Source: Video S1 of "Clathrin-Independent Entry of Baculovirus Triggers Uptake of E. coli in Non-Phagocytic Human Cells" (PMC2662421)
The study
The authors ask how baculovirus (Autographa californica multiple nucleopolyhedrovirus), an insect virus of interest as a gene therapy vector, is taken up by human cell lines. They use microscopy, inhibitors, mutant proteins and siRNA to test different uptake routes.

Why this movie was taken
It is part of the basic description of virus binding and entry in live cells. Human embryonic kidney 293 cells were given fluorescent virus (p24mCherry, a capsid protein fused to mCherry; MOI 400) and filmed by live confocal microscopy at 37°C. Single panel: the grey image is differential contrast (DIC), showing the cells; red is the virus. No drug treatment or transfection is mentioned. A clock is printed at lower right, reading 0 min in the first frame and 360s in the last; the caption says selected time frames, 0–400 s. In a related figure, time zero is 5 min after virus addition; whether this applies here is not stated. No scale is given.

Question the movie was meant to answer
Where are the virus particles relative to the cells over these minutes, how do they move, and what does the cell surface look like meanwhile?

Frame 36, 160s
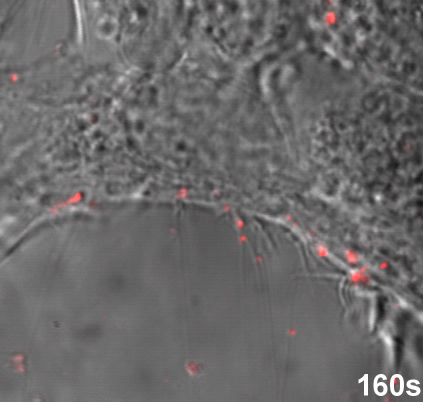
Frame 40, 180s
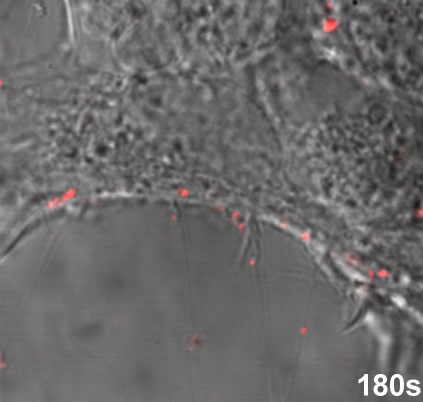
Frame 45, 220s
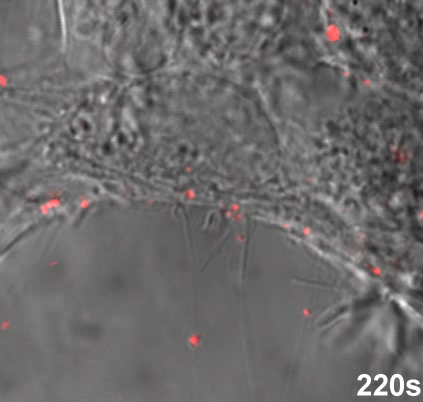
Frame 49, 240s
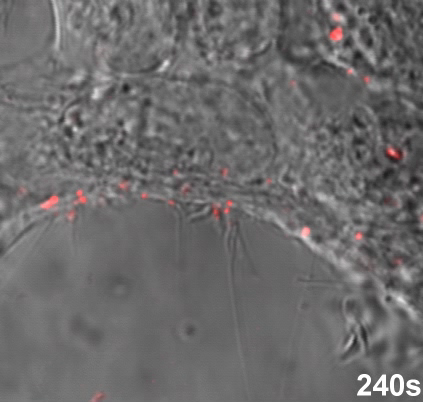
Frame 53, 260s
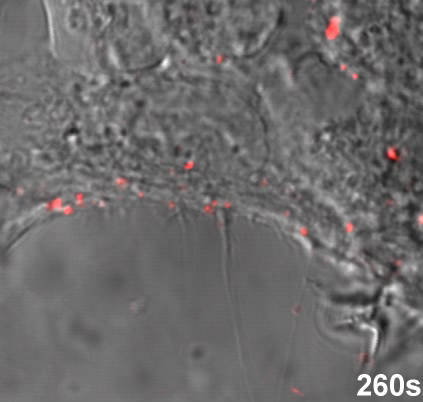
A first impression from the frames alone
Candidate entry track: a lobe of the largest clump dims, shifts cellward as a blurred spot, then is bright again well behind the margin. The notes treat the clump's disappearance near 180s and the later spots behind the margin as separate events. On the contact sheets the cell-side lobe is bright at frames 34-36 and dull but still in place at frames 39-41 while a double-edged ridge sharpens beside it. A dull spot then lies deeper at frames 43-47, and a compact bright spot occupies that same deeper position at frame 49. It stays there until about frame 68 and has almost gone by frame 70. The spot beside it on the cell side stays bright over frames 36-45, which argues against bleaching or a uniform focus change. If this is one object, it is the best candidate in the movie for a clump being folded in and taken into the cell. Inference: the identity link is weakest between frames 41 and 43, and the final bright spot is smaller than the original lobe, so it may be a fragment or another particle coming into focus.

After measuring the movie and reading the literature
Fading virus clump and deeper spot are two objects
A virus clump at the cell edge fades, and a virus spot further inside then brightens, but the two are visible at the same time, so the movie does not show that clump moving into the cell.

What cannot be tested comes first: with one focal plane and no membrane dye, surface quench or second movie, no spot here can be shown to be inside the cell. This is one event in one movie.

The first reader proposed that one lobe of the largest virus clump is folded in at the cell edge, slips inward as a blur and reappears as a bright spot inside. It named a fair refuting test: the dull lobe and the deeper spot visible together in one frame. I checked every original frame.

The lobe does fade. Its red peak is 120-146 in frames 33-37, then 95, 38, 53, 45, 25 and 12 by frame 43, with little movement. The neighbouring spot stays bright until frame 46 and total red rises over the movie, so bleaching is not the cause. So far the reader was right.

The deeper spot is a second object. Both are separate peaks in 11 of 14 frames from 33 to 46, and in 3 of 3 at frames 41-43, which the reader named as the weakest link. There the lobe and deep peaks are 45 and 16, 25 and 20, 12 and 29, about 22-26 pixels apart, with almost no red between them. The dull spot of frames 43-47 is the second object brightening while the first disappears. The count also has failures: frames 40, 44 and 45 do not pass, and 36, 37 and 41 pass narrowly. The faint early stage of the deep spot is therefore likely rather than certain, although random cell positions do not give a comparable run.

The cause is inference. All 4 fading objects measured widen as they dim, and the deep spot narrows as it brightens, as expected of particles crossing the focal plane; local DIC texture softens from frame 43. Against this, summed red falls too, dim widths are biased by haze, overall DIC sharpness hardly changes, and the neighbour stayed bright while 3 margin objects faded. Break-up along the margin may contribute. Transfer of an unseen fragment remains possible, at about 5%.

The source paper says viruses are engulfed from ruffles and in large invaginations and prints stills of this field, but does not follow this clump. Published tracking of the same virus in insect cells used clathrin and early endosome markers to establish entry. Nothing new is left here. The proposed entry track should be dropped.

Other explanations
1. Whole lobe folded in and carried to the deep spot (first reader). For: order of events, same general direction, ruffling beside it. Against: both present together, 3 of 3 at frames 41-43, and the earlier faint deep peak. About 2%.
2. A fragment leaves the lobe and becomes or joins the deep spot. For: the lobe loses more red than the deep spot gains (deep about 5,100 at frame 49, lobe about 16,000 at frame 34); the faint early link is imperfect. Against: no bridge in frames 41-43; faint deep peak before dimming. About 5%.
3. The lobe leaves the plane (up, down or into the cell) and the deep spot is unrelated. Compatible with the preferred reading; entry cannot be told from movement along the surface in one plane.
4. Lobe material breaks up along the margin. A small piece joins the neighbour in frames 40-42 (371,274 to 375,274). Probably contributes; not large enough to account for the loss.
5. Bleaching: rejected; total red rises and the neighbour holds to frame 46.
6. Stage drift: rejected; local shifts mostly below 1 px per frame against 22-26 px separation.

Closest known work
Nearest: PMC2662421 (source, opened): reports ruffling and engulfment of several baculoviruses in ruffles and invaginations; the general event is claimed there, and this clump is not followed. PMC6266293 (opened at passages): single-virus tracking of mCherry-labelled AcMNPV in insect cells with clathrin and Rab5 markers; same virus and live approach, but single particles, insect cells and markers that establish entry. PMC2944813 (opened at passages): Ebolavirus uptake with ruffling and macropinosome markers; same kind of event, other virus. PMC3375293 (African swine fever virus; seen in search a check, not opened). Left as new: nothing, since the proposed track does not hold.

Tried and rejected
Peak detection in frames 33-52; linking of the deep spot both ways in time; lobe intensity and width; profile between the objects; random-position control; a per-frame coexistence count with background and trough limits; widths of four fading objects; drift by phase correlation; total red for bleaching; DIC texture for focus.
Limits: the background box in a check lies elsewhere in the cell and contains real spots in some frames (44-45, 48 on), which makes the test strict there. The link in a check lost the deep spot at frame 52, so its later values are invalid; the wider link in a check replaces them but spans a 9 px step at frames 51-52, so identity across it is likely rather than proved. The lobe's summed-red window may include adjacent clump material early on. The upper-left clump track in a check mixes objects after frame 38 and was not used. The deep spot cannot be placed inside the cell rather than on its upper surface.

